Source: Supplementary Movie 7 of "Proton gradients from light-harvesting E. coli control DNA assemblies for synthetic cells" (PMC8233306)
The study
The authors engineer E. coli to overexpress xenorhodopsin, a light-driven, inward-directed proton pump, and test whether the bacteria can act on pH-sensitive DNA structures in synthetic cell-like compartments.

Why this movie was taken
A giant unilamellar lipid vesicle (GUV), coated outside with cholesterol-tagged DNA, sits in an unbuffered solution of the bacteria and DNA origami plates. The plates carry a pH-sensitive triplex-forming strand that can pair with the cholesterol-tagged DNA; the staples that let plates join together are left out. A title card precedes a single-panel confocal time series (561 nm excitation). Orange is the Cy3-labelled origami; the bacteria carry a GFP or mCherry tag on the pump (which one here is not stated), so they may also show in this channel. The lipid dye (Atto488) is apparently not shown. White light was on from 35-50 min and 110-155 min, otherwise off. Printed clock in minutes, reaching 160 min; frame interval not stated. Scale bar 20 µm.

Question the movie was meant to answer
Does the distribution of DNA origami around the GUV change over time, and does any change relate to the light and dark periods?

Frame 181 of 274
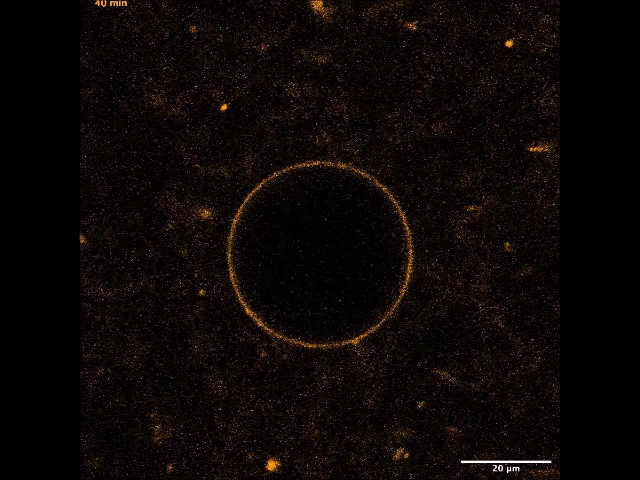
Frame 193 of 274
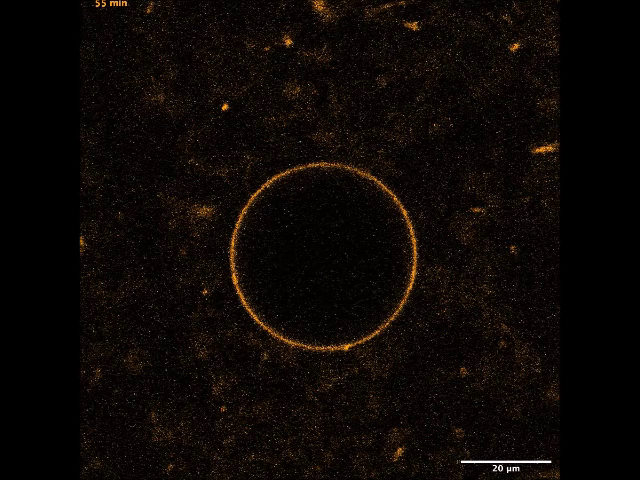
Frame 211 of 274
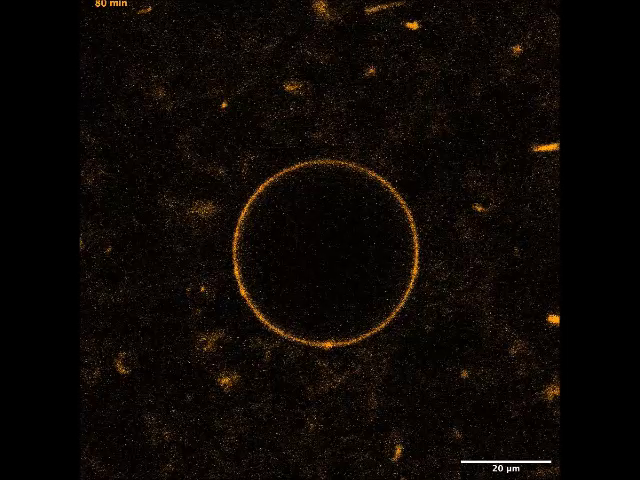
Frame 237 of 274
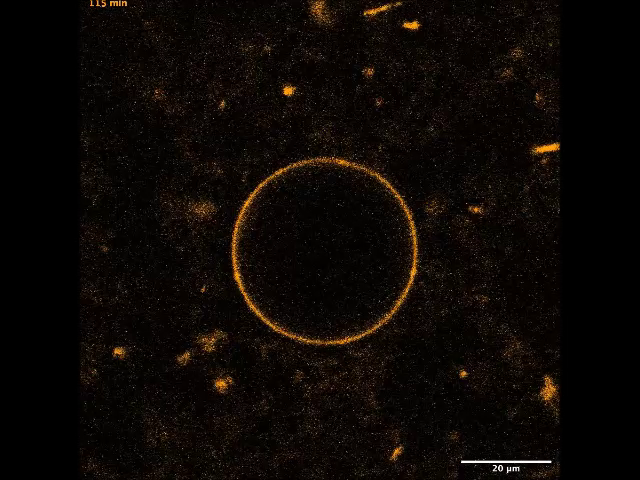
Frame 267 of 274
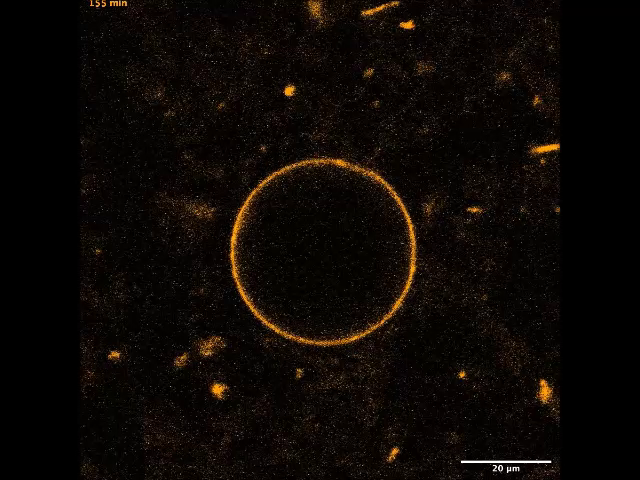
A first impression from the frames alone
The origami coat acts like a ratchet: it adds in light, is retained for about an hour of darkness, then adds again. Seen: the Cy3 rim slips about 9% by 65 min, holds level to 110 min, then rises about 20% within five minutes of renewed light. The resumed gain shows the plateau was not exhaustion of anchors or plates. Established: acidity favours the triplex, so a reversible switch should release plates as pH relaxes. Inference: several DNA pairs per plate, or hysteresis between opening a free triplex and displacing a paired strand, could make the membrane integrate past light doses. Lasting alkalinity would give similar retention, but growth would then be expected to continue in the dark unless binding had equilibrated. pH is not measured here.

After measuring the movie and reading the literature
DNA coat mostly stays on after light stops
On one lipid vesicle, DNA plates that attached while light drove the bacteria mostly stayed on through an hour of darkness and more joined in the next light period, a pattern the source paper already plots for 11 vesicles and explains.

What is seen: on this one vesicle the DNA coat grows in light, is nearly all kept through an hour of darkness, and grows again in the second light period. The file holds 33 real images five minutes apart. Rim brightness goes from about 18 in the first dark period to 46.8 at the end of first light, 43.3 at the first dark image, then a level 43.7 with no decline to 110 min. It is 52.4 five minutes into second light and 65 by 155 min. The second step appears in 32 of 36 rim sectors while the far background stays flat. Two measures differing in their exposure to display clipping give the same pattern, with 9-10% of the first gain lost in the dark. The initial drop is small and near the noise. Rim width grows late, so the final size of the gain is less sure than its onset.

Repeats are limited. No other opened movie shows origami through light and dark, or a second light period. With the single strand, retention appears on one GUV (Movie 6) and in 7 of 7 droplets still tracked at the end of Movie 3. Movie 3 also speaks against a strict light-only rule: its rim/lumen ratio goes on rising in 13 of 14 droplets after about light-off, and it rises through lumen loss, not a brighter rim.

The cause was not tested on this vesicle, where pH was not recorded. The best explanation is hysteresis: binding needs a rise in pH, but unbinding needs a lower pH than binding did. Supp. Fig. 12 shows this for the single strand in droplets. Supp. Fig. 2 shows that after a long illumination bulk pH drops within minutes to slightly below its starting value and stays there, which makes lasting alkalinity unlikely. Slow release of plates held by four strands may contribute and cannot be separated here; the single strand is also retained, so four bonds are not required. Plates do leave at pH 5.6, which argues against permanent sticking.

None of this is new. The paper states that attachment happens repeatedly and only in light, that the amount stays roughly constant from 50 to 110 min, that hysteresis explains it, and that the second cycle resumes attachment. Fig. 5b plots it for 11 vesicles. Both mechanisms the reader proposed are in the text.

One measurement runs against "ratchet" as a general description: the 11-vesicle mean loses about a third of its first gain in the dark, by eye. This movie is therefore a better-than-average example of retention. The finding is real, already published, and should score low.

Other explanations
1. Slow release alone (four-bond plates taking hours), no shifted threshold. For: the paper says complete detachment took several hours, and the n = 11 mean declines gradually. Against: this vesicle shows no decline from 55 to 110 min, and the single strand is also retained. 0.12; not separable here.
2. Lasting alkalinity. For: no pH record on this vesicle; unbuffered. Against: bulk pH drops sharply on light-off and stays low, the dye falls after 3 of 3 pulses, and growth stops in the dark. 0.03.
3. Imaging artefact (gain, focus, clipping, repeats). Against: flat far background, three rim measures agree, onset at light-on in 32 of 36 sectors, n = 11 in the paper. Bleaching would cause loss, not retention. 0.02.
4. Plates sticking nonspecifically or to each other. For: membrane-bound monomer plates do not recover in FRAP over about 30 s (Supp. Fig. 18c). Against: bound plates leave at pH 5.6, monomers included (Supp. Fig. 20). 0.03.

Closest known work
PMC8233306 (opened): the source paper; same experiment, same retention and resumed gain, same explanation. It differs only in averaging 11 vesicles, with more dark loss than this one. Nothing of the submitted finding is left as new.
PMC10450806 (passages opened): pH-driven triplex/duplex strand displacement in solution; the strand re-forms a duplex when pH is restored. No membrane, no light, no hysteresis in the passages searched.
Listings only, not opened: PMC10278177, PMC8280702, PMC13051421.

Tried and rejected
Rejected: global gain step; repeated frames read as a plateau (33 distinct images); clipping as the source of plateau or step (flank and core measures agree); a local patch driving the step (32 of 36 sectors). Weakened by my own check: the Movie 3 rim/lumen ratio given earlier as clean support is driven by lumen loss, and objects drop from 14 to 7 by the end. Movie 1 dye rises at about 20, 35 and 50 min on its own clock, not 10, 25 and 40 as captioned; only rise and fall were used. Literature searches found nothing closer than the source paper.

